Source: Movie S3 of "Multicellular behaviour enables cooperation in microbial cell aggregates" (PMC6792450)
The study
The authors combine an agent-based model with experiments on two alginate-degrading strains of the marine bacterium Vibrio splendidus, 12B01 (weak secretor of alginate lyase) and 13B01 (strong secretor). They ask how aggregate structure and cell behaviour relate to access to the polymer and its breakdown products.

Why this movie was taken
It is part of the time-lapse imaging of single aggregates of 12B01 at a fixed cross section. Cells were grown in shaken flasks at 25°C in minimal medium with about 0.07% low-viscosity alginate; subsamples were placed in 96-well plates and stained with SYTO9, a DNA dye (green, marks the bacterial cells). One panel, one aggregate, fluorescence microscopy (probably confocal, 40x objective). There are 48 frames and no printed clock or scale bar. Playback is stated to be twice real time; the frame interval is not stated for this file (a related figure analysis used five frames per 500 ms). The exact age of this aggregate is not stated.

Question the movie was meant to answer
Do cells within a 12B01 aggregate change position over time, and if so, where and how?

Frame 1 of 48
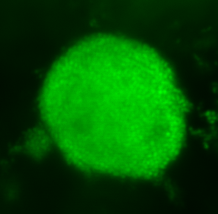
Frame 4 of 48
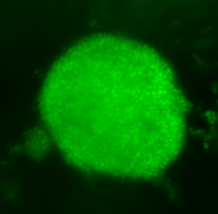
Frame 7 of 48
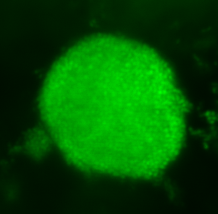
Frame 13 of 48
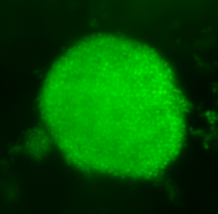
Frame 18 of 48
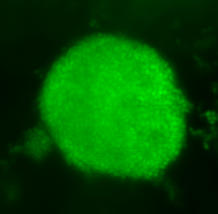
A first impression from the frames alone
Packing dips several cells wide open and close without a shared direction. Dim patches up to about five cells wide appear and fill within a few frames (for example frames 1 to 4, 14 to 15, 18 to 21 and 25 to 31). In a crowd that looks packed, independent jostling should give dips about one cell wide. Larger ones suggest collective density fluctuations, as known in active matter, or groups of rods tilting together or leaving the section. Shadows from cells moving between the objective and the plane could look alike. The collective reading is inference.

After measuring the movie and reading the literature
Moving core shows dips; oversized ripples not found
In one ball of marine bacteria, dim patches a few cells wide come and go in the moving core but not in the still shell, and their size and number are compatible with short-range chance ripples blurred by the microscope rather than the oversized collective fluctuations proposed.

Cells in the middle of this Vibrio splendidus 12B01 aggregate move while an outer shell stays put. The first reader saw dim patches several cells wide opening and closing in the moving part and suggested collective density fluctuations. The patches are real. The collective reading is not supported, though a weak form survives, and the tests that would settle cause (several planes, non-motile cells) cannot be run on this movie.

Five of six sites checked dim by 5-15% and recover within a few frames; the frame 14-15 example is weak where I sampled it. About 3.5% of core pixels lie more than 5% below the mean, against none in the held shell imaged at the same moment. Jitter is a tenth of a pixel and unrelated to dip depth. The typical dip is under 5 px; only 8 detections in 7 of 48 frames exceed 15 px.

Would a stirred crowd without long-range order look like this? If swimmers produced dominant oversized fluctuations, variance times window area should keep rising. It levels off: slope 0.10, interval -0.07 to 0.22. Fields of independent grains with a blur halo give 0.11±0.19 to 0.21±0.10; adding long-range fluctuations as a quarter of the variance gives 0.61±0.17. A tenth, at 0.35±0.15, cannot be excluded, and the halo was assumed. The fine width of core fluctuations is no greater than the still shell's texture, so part of the patch width is blur plus cell size.

Evidence the other way is modest. Large dips number 8, against a mean of 3.7 in matched random movies (p 0.075) and 4 large bright patches. This is a hint, not a result.

The dips share no lasting direction: flow maps of the two halves disagree and net rotation is near zero, while an imposed rotation was recovered. This limits a steady swirl over the movie and does not contradict the paper's five-frame vectors.

A single plane cannot separate fewer cells from a passing shadow. Nor are dips special to this strain: by the same measure the 13B01 aggregate has 2.5-2.9% dip pixels, decaying more slowly, so it is not the clean absence one would want. The hollow 12B01 interior fluctuates far more, but as sparse bright cells.

The paper already reports the mixing core; I found no mention of dips. Dense motile E. coli with small moving domains is the nearest outside case. What is left as new is a small description of one aggregate.

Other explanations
1. Dominant long-range collective fluctuations: about 5%. For: some dips are several cells wide. Against: plateau, with 25% admixture visibly too steep. A weak component (about 10%) survives.
2. Small aligned groups tilting, moving together or leaving the section: about 15%. For: mild excess of large dips, p 0.075; such microdomains exist in dense E. coli. Against: no measurement favours it; orientation is unresolved, so untested.
3. Shadows or changing haze from cells in other planes: about 12%. For: one plane; fine texture falls with brightness with slope 2.39 [2.02-2.79], r 0.18, near added shadows (1.97), and well above added haze (0.84); dips also appear in 13B01, where swimmers pass around. Against: bright patches match dips; true cell loss would give the same slope, so undecided.
4. Drift, focus, bleaching or compression: below 3%. Against: the held shell has no dips, jitter is uncorrelated.
5. A steady swirl carrying holes: unlikely over the whole movie. Against: a check. Brief or fast local flow is not excluded.

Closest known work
Nearest: PMC6792450 (source, passages opened), same movie and moving core; what is left is only a description of the core's transient dips and the scaling test.
PMC11238424 (passages opened): dense motile E. coli in a quasi-2D chamber, with small aligned microdomains (characteristic area 8.3 µm²) moving together. Same: dense motile crowd. Differs: single layer, another species, orientation resolved.
PMC13490374 (passages opened): dense motile bacteria in droplets with collective flow at the equator; passages concern flow and interface shape, not internal dips.
PMC9273218 (passages opened): swimmers open transient pores in a host biofilm, citing Houry 2012; single swimmers in another species' matrix.
PMC8609355 (passages opened): V. cholerae 'voids' entered using flagella; scaffold structures, not transient dips.
PMC5056481 (passages opened): dynamic motile E. coli autoaggregates; the passages read give no internal packing.
Giant number fluctuations in colonies and swarms are remembered; two searches did not return those papers, so this lead is untested.

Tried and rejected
Corrected since the first draft: I had called the 13B01 aggregate (S2) nearly still, an expected absence; like-for-like measurement gives 2.5-2.9% dip pixels, so that is withdrawn. The large-dip surrogate was redone with persistence in time.
Rejected as causes: jitter, bleaching, duplicate frames, saturation; steady flow or rotation, with a rotation control; dominant long-range variance, with controls and admixtures.
Not decisive: shadow against cell loss by fine texture. Small-window matching: core peak 0.70 against 0.58 for unrelated frames, too weak to track, and no held windows qualified as a control. The amplitude row in a check (coreF, coreInst sd) is inflated by edge normalisation; only shapes were used. A check ended in an error before its skew test, redone in a check.

